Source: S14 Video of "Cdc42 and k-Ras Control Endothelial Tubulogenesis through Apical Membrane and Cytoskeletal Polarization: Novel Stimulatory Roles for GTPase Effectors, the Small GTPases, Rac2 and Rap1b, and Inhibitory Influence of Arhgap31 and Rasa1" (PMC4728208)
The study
The authors suspend human umbilical vein endothelial cells (ECs) as single cells in 3D collagen type I gels, use siRNA to lower small GTPases, their effectors or their GTPase activating proteins, and test what this does to the behaviour of the cells.

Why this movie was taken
It is a control, a second field of ECs treated with control (non-targeting) siRNA, for comparison with the movies of ECs treated with siRNAs to specific genes. The cells are in serum-free defined medium with the growth factors called the Factors (SCF, IL-3, SDF-1α and FGF-2 in the gel). Single panel, grey-scale transmitted light, 20X objective, inverted microscope; no fluorescent marker. Time-lapse over 72 h, shown at 7.7 frames/s; the interval between frames is not stated. No clock or scale bar is visible in the first and last frames.

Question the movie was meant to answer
How do control siRNA-treated ECs behave in a 3D collagen gel over 72 h, in their movement, shape, internal structures and contacts with each other?

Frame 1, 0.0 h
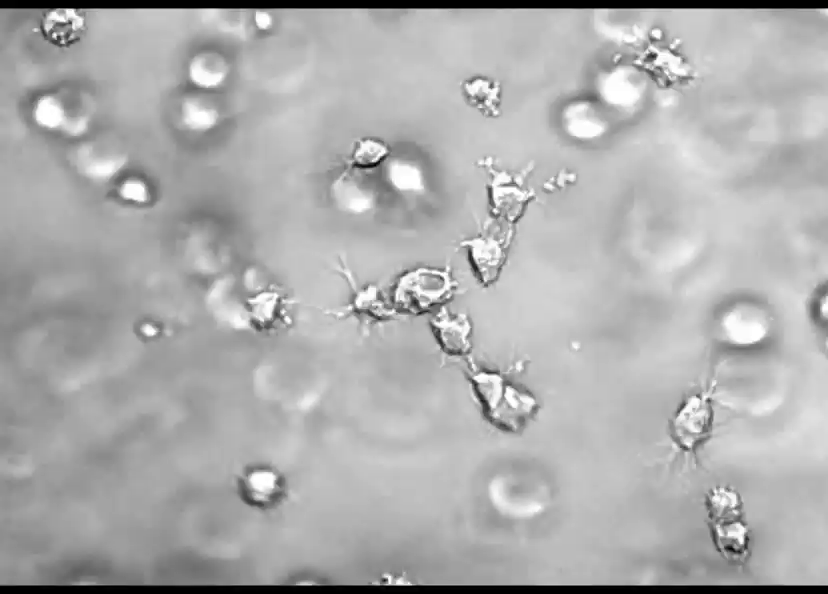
These human endothelial cells were seeded singly in collagen I and are being asked to build capillary-like tubes from scratch. In earlier work on this type of assay, ECs grip collagen mainly through α2β1 integrin, and Cdc42, Rac and their effector kinases drive protrusion and the formation of fluid-filled vacuoles. The vacuoles fuse into a lumen, while MT1-MMP cuts the matrix to open tunnels through which cells move and meet. With no serum, the Factors supply the survival and morphogenic signals. Control siRNA should leave this machinery intact, so these cells set the baseline for the knockdowns.

The cells have already begun to engage the matrix, so the first frame probably comes some time after seeding. Several extend fine, branched processes into the collagen, as a lone cell at the right does from both ends. Near the centre, cells lie end to end in a broken, branching chain, either touching or nearly so; a still frame cannot show whether they migrated together or were seeded close. One chain cell encloses a large, clear, sharply rimmed compartment, probably a vacuole or early lumen, and the cells at the chain's lower end hold similar clear spaces. Other cells remain round, and a few look knobbly or fragmented, from blebbing or possibly death. No continuous tube is visible yet.

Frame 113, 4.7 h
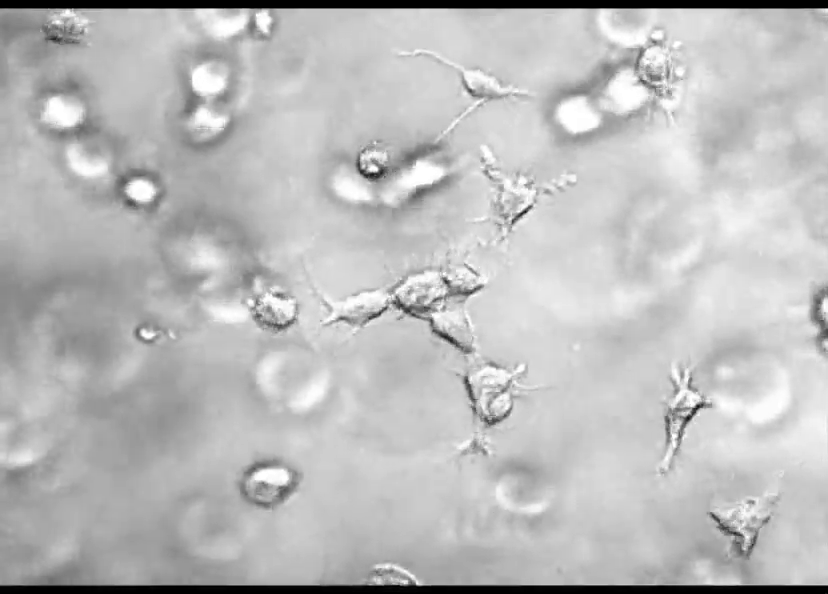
The cells are exploring and sorting out their contacts, with protrusion and traction now outpacing stable lumen growth. At the core of the chain, the cell just above the vacuolated one moves down and joins it by about 1.6 h, so active migration helps build this cluster. Its link to the cell above thins and opens into a gap. The leftmost chain cell sends out two long processes, retracts them and stands apart at 3.9 h, then rejoins the cluster by 4.7 h; its junctions are evidently still reversible.

Clear compartments come and go. The large one in the chain cell gives way to several smaller spaces and then becomes indistinct, while the lowest cell shows rounded compartments. Vacuoles may be splitting, fusing or emptying, though cell rotation could also hide them.

The knobbly cell at the top, which I thought might be dying, was viable: it extends three long processes. The knobbly pair at lower right also spreads into one angular mass. Probably Rac- and Cdc42-driven actin assembly powers this spreading.

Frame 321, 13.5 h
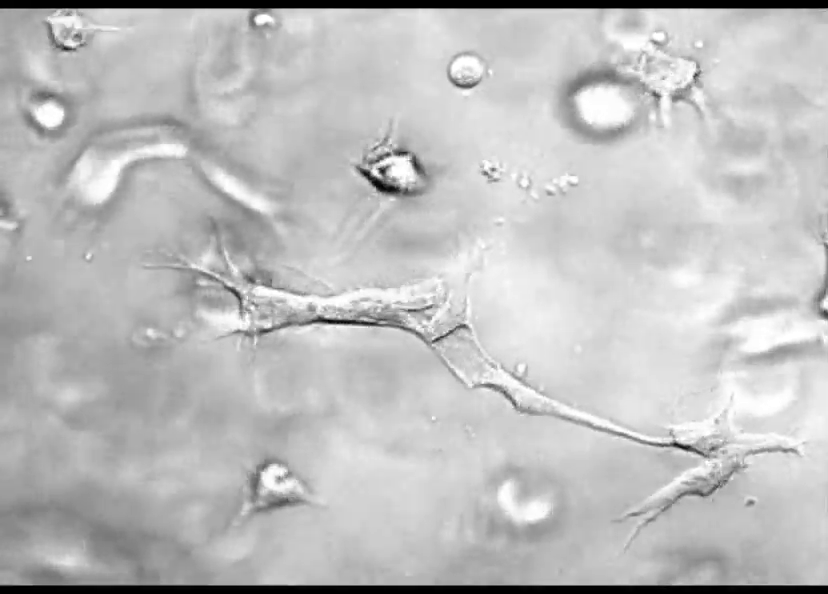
The separate cells are now assembling into one multicellular cord, as protrusions that find a neighbour become lasting bridges. The top cell of the chain reaches down across its gap at 6.7 h and is drawn into the central cluster by 7.4 h, leaving beaded residue where it sat. The cluster sends a process back to that residue at about 10 h, so the abandoned path may be easier to re-enter. The cluster's leading process touches the rounded cell to its left at about 8 h. That bridge is a thin cord at 9.1 h and broadens after 10.6 h, while the once-rounded cell spreads and fans processes from the cord's free end. The lower cell rejoins the cluster by about 7.6 h. A thread already links it to the nearer right-hand cell at 8 h, and by 10.6–12 h this has become a firm bridge to the right-hand pair. Cadherin junctions and actomyosin tension probably stabilise and straighten these links.

The cord now has smooth, nearly parallel borders, and its middle segment looks clear. This may be an early shared lumen, but flattened cells would look similar. Cells in another plane at upper left also merge into an elongated structure. By contrast, the lone upper cell that had sent out three processes retracts, respreads and is round from about 11.3 h; its fate is unclear.

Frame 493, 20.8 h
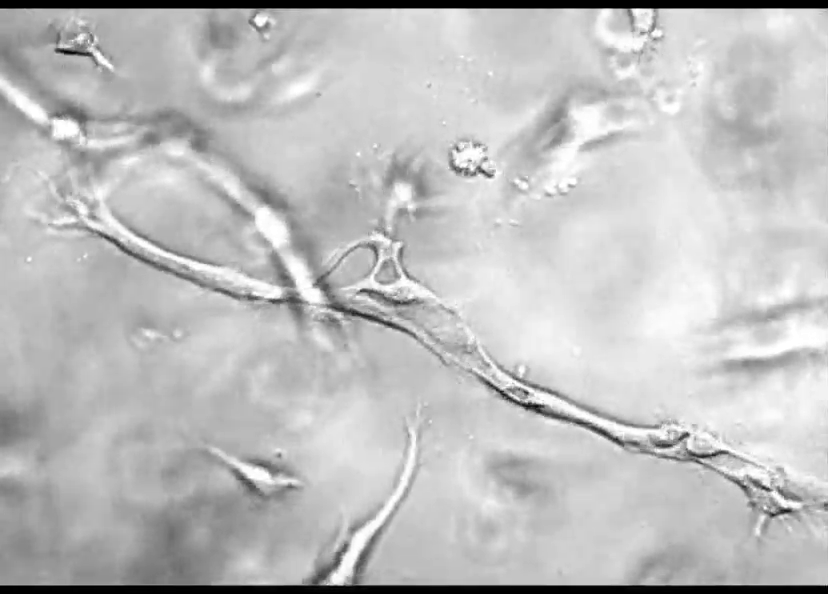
The cord is growing by recruiting cells and extending at its ends, with no stable lumen yet. Its clear middle segment narrows to a gap crossed only by fine threads at about 14.2 h and is spanned again by 14.8 h, so it was most likely a thin cell sheet and the cord nearly broke there. Its left tip fans out fine processes and advances well into the collagen, while the right-hand cells withdraw their side branch by 17.2 h and align with the cord. Actomyosin tension probably drives this straightening. The cord's upper process returns to the beaded residue at 16 h, then withdraws by 17.7 h.

The spiky cell above the cord shows clear compartments at 18.4 h and plants two legs on the cord by 19.6 h. By 20.8 h looped struts remain and the cord below is broader, so the cell may be pulling itself in. The blurred upper-left structure lengthens across the cord, but in another plane, so fusion is unproven. Another cell enters from below and reaches toward the cord.

The middle segment is slim at 19.6 h and wide again at 20.8 h, further weakening my earlier lumen reading. Small rimmed compartments farther along may be vacuoles or gaps between cells. The round upper cell turns granular and drifts toward the cord without visible processes, coming up against the residue by 20.7 h; it may be blebbing, pausing or dying.

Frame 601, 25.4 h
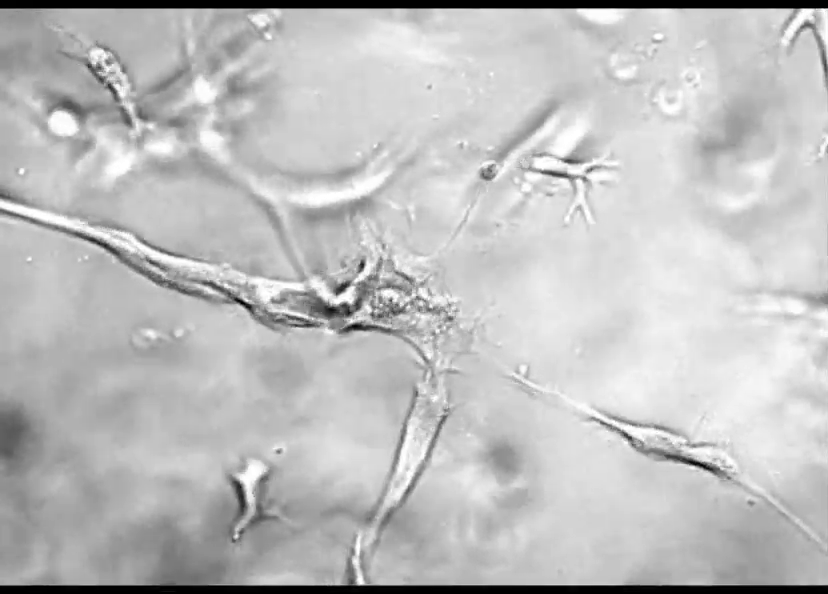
The network is being rewired: the single cord becomes a branched hub as new cells dock and an older link gives way. The cell from below touches the cord at 21.5 h, and its thin bridge persists and widens by 25.4 h. The upper-left structure also appears to dock: its end comes into focus at the cord at 23.1 h and remains joined by a thinning strand, firmer evidence for contact than before.

Meanwhile the cord's right arm thins from 22.3 h to a barely visible thread, leaving its cells as a stretched spindle. Opposing actomyosin pulls probably strain these junctions, while cells redistribute toward the hub. The hub flattens into a sheet, then turns granular with small rounded compartments at 25.4 h; these could be vacuoles, blebs or early death.

The left arm thickens and shows elongated clear spaces, possibly an early lumen or overlapping cells. The granular upper cell respreads from about 22 h beside the old residue and extends forked processes, so it was alive. The hub sends a thin process up to that residue, arriving at about 24.6 h while the cell still lies against it; by 25.4 h the cell has moved off and the process is thinning, so any contact was brief.

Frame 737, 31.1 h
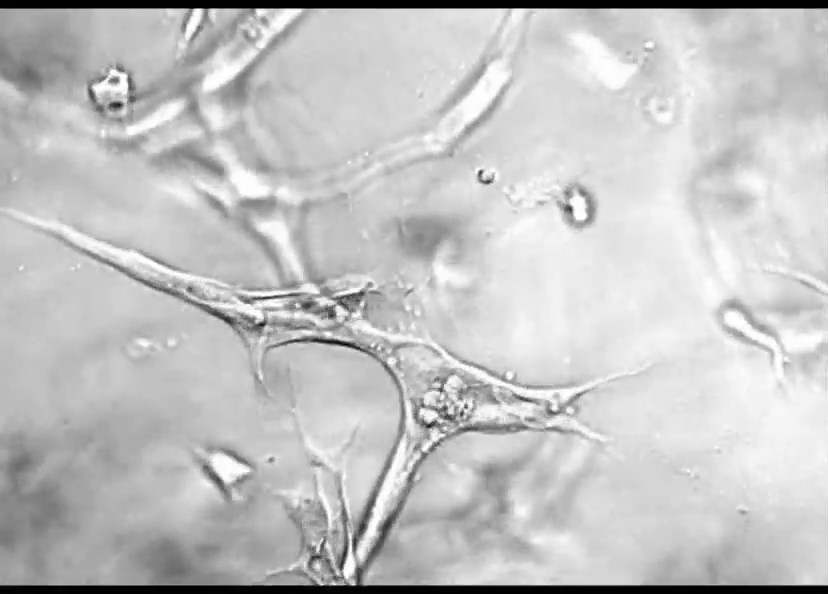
The hub repairs itself and reclaims the cells it was losing. The granular sheet first pulls back to a ruffled, blebby edge (26.3–27.3 h), while the stretched spindle's thin process attaches to the tip of the lower arm. By 28.2 h a broad, thin sheet joins hub, lower arm and spindle, so the granularity at 25.4 h did not herald death of the hub. By 29.2 h the spindle's far end has let go and its body has shortened into a forked arm, leaving specks in its path. This suggests rear detachment and actomyosin contraction, with smooth concave borders indicating tension across the junction.

The upper structure's strand to the hub thickens, and its other branch lengthens with parallel borders, possibly as a tube. New processes rise from the lower arm's base. One appears to touch the small lower cell at 28.0 h, and others grow toward a spur on the left arm, without clear contact there. The forked upper cell rounds, respreads and rounds again.

From 30.5 h a cluster of rounded compartments builds up in the sheet and is distinct by 31.1 h: perhaps vacuoles, though blebs or a rounded cell remain possible.

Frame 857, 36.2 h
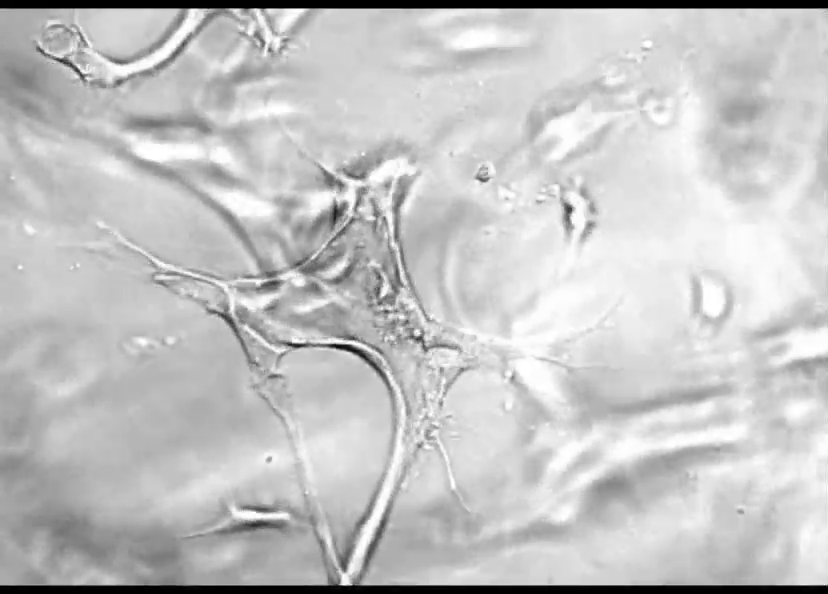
The hub spreads into a broad multicellular sheet, draws in a cell from above and closes a network loop. A thin lamella pushes from its upper edge from 31.9 h, and its spike meets the underside of the upper structure's parallel-sided branch by 32.6 h. From 33.3 h the branch's bright body slides down its own length, and by 33.8 h it sits on the tip of the new spiky arm with only a faint thread behind it. The branch was therefore more likely a stretched cell than a tube, and the arm probably captured and pulled it in. Meanwhile the left arm and right fork shorten. Probably Rac-driven protrusion at the new front is coupled to actomyosin retraction elsewhere.

The lower arm's side process fans toward the left arm at 33.6 h, meets it by about 34.5 h and becomes a taut strand by 35.3 h. The enclosed space is most likely collagen between cords, not a lumen.

The rounded compartments stay clustered until about 35.2 h, favouring vacuoles over transient blebs. They look finer and streaked for a while, then regroup at the sheet's waist by 36.2 h; no lumen follows.

Blurred cells in another plane link up on the right and end at the hub's right corner by 35.6 h, where fine processes fan out. The small knobbly cell at upper left joins another cord, whose tip holds a rimmed clear space at 36.2 h.

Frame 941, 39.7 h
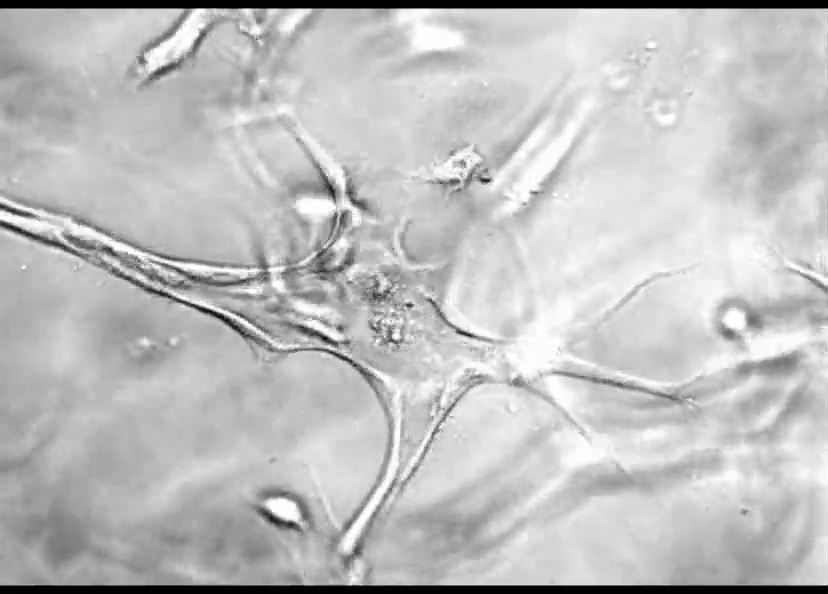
The hub is shifting its outgrowth to the left, at the cost of the loop it had just closed. The loop's strand lets go of the left arm by 36.8 h, leaving a faint thread, so that contact had not matured. Freed of it, the left arm elongates past the field's edge by 37.9 h and thickens. Its smooth borders and lengthwise internal lines suggest aligned cells or an early lumen, which this view cannot distinguish.

The upper lamella crumples and retracts by 38.5 h, probably through actomyosin contraction, while its fine side process thickens toward the upper structures. The right-hand processes become longer and firmer.

The regrouped compartments persist beside the retracting edge; vacuoles remain likely, but no lumen forms. The rimmed clear space at the upper-left cord's tip opens into a fork by 36.8 h, so it was probably a thin web between two processes rather than a vacuole, and the tip has withdrawn by 38.9 h.

The lone upper cell respreads and crawls toward the hub. The small lower cell reaches the lower arm's base with a thin process, but rounds up by 38.7 h and is free again by 39.7 h.

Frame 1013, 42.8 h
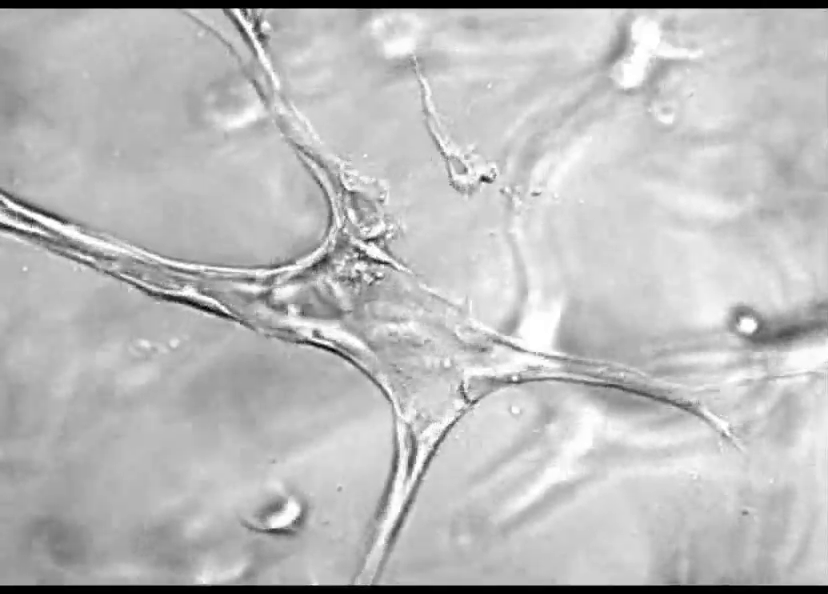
The hub is consolidating from a star of probing processes into a few thick multicellular cords. Of the three right-hand processes, the lower disappears from view by about 40.7 h and the upper retracts by 41.7 h. The middle one widens, forks and ends in a spiky, advancing tip, so my "longer and firmer" lasted for only one of them. Probably adhesion and Rac-driven actin growth stabilise that arm while actomyosin reclaims the others.

The side process toward the upper structures becomes a continuous cord reaching the field's edge, and the lower arm's two legs zip together, perhaps through growing cadherin junctions. A short-lived spike from the hub's upper edge appears to fold into the upper arm's base, where the rounded compartments now lie; no lumen forms. The cords' paired borders still do not prove one.

The lone upper cell first backs away, then moves toward the hub again, trailing a long process toward a blurred cell above; contact there is unproven. A blurred, parallel-sided structure at upper right shortens and sprouts spikes, behaving like a cell rather than a tube. It leaves a faint outline down to the right arm's base, from which another blurred bright body begins to rise by about 42 h.

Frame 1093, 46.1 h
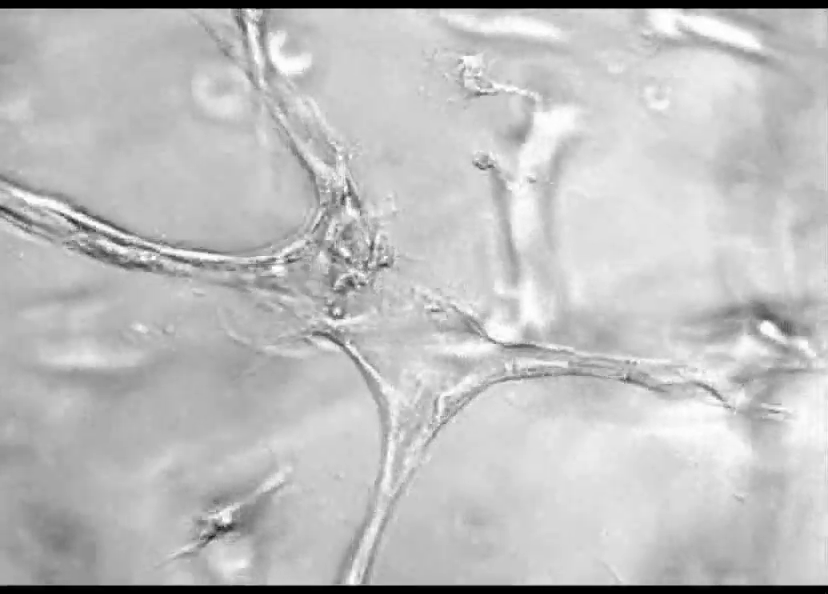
The hub's centre is thinning as its arms keep pulling, so that only a sheet now links the left and upper arms to the lower and right ones. The smooth border that joined the left arm to the lower arm breaks down from about 44.5 h, and a thin, fibrous sheet fans out there. A slender cell at the hub's upper edge bows away at 45.0 h, and from 45.6 h that edge frays. Probably actomyosin pull along the cords is thinning the cells between them. A focus shift at 46.0 h makes the hub look more ragged than it is, but the fraying starts before it. The rounded compartments persist at the upper arm's base without making a lumen.

The right arm abandons its old tip, which thins to a thread by 45.0 h, and advances along a new line toward the field's edge. In another plane, the blurred body above its base lengthens upward between paired borders and is level with the lone upper cell's path by 46.1 h.

The lone upper cell stretches across the old residue, contracts and backs away, later reaching out again. The rounded lower cell was alive: it sprouts spikes by 43.9 h and becomes a spindle, so rounding here is often a reversible pause in migration.

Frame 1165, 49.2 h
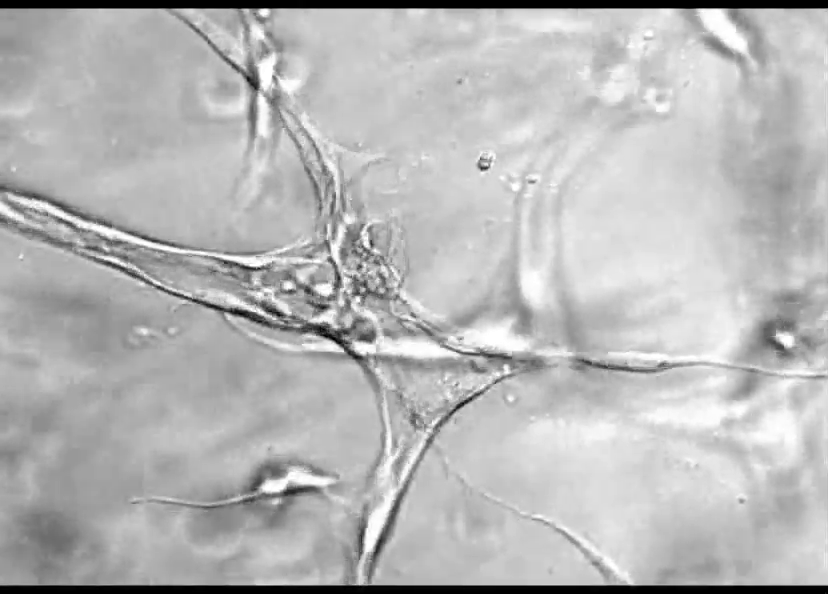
The hub reknits in two attempts and takes in the lone upper cell. By 47.2 h smooth borders again join the upper arm to the right arm and the left arm to the lower arm, but the upper border lets go at 47.4 h and stays ragged until about 48.2 h. The lone cell compacts, leaves the residue and lands a process on that frayed edge by 48.5 h. The border is smooth again by 48.9 h, and by 49.2 h the cell has apparently merged into it. Its arrival and new cadherin contacts probably help to close the edge; the order fits, but the cause is unproven.

Recruitment continues below: a process from a cell beyond the field grows in from 47.2 h and reaches the lower arm's base by 49.2 h. The small lower spindle polarises toward that arm, trailing a long tail. The right arm slims to a taut strand, probably as cell bodies withdraw hubward, while a blurred body at its base stretches into a straight band under the hub by 48.5 h.

Clear rounded compartments increase at the left arm's widened base, favouring vacuoles, without a proven lumen. The bright body between the upper-right borders moves up and fades, leaving paired borders, possibly an emptied matrix tunnel.

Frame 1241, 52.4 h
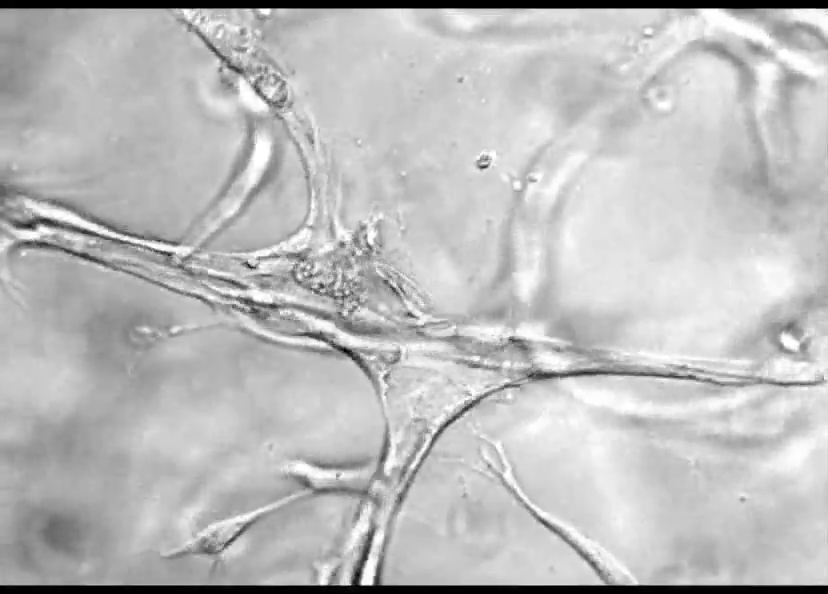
The hub is pulling its left and right arms into a single axis while its side branches explore. The right arm, a thin strand at 49.2 h, broadens from 50.8 h, and by 52.4 h lengthwise lines run through the hub into it. Cells and their actin bundles probably align under tension, though paired borders still prove no lumen. The larger clear compartments give way to a granular cluster by 51.8 h, so vacuoles, if that is what they are, still fail to enlarge into a lumen.

The contact I reported from the cell beyond the field fails: its thread is gone by 50.2 h, then the cell sends out a new forked tip. The small lower cell shifts its body away from the lower arm, leaving a blunt stub that reaches the arm by 51.8 h and stays joined to the body by a thin bridge; reversal is likelier than division, but unproven.

At upper right, a cell extends along the paired borders, which brighten down toward the right arm, supporting reuse of a matrix tunnel. The upper arm turns granular and gains a rimmed compartment, while the blurred process beside it reaches the left arm, perhaps in another plane.

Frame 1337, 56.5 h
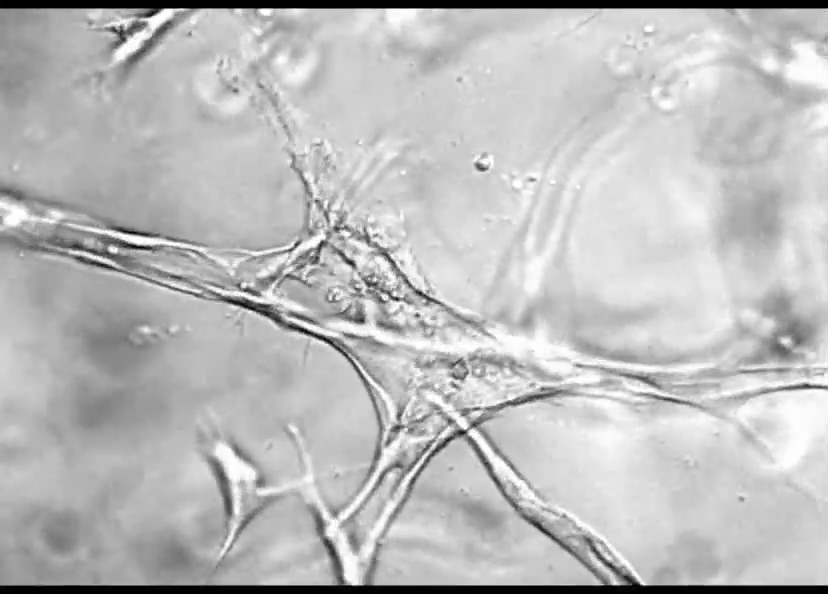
The hub is losing its upper arm but gaining a new cell from below, so turnover still outpaces lumen formation. The upper arm thins to a strand by 54.4 h and breaks by 55.1 h. Its spiky outer end stays apart while granular material gathers at the hub, and only a frayed thread remains, probably because actomyosin contraction overcame a weak cell contact. The blurred process beside it shortens into the left arm, apparently merging by 55.8 h.

The cell from beyond the field reaches the lower arm by 53.1 h, and this time the contact holds: its shaft thickens and its tip overlaps the hub sheet by 56.5 h. The small lower cell contracts away by 54.4 h after being continuous with its stub, which further weakens division. The lower arm then sends out a spike that meets its process.

A dark, vesicle-bearing knot travels steadily from the left arm's base across the hub, probably carried by a cell migrating within the sheet. More rounded compartments appear around it, without forming a lumen. The lower arm's legs separate again, so their zipping was reversible.

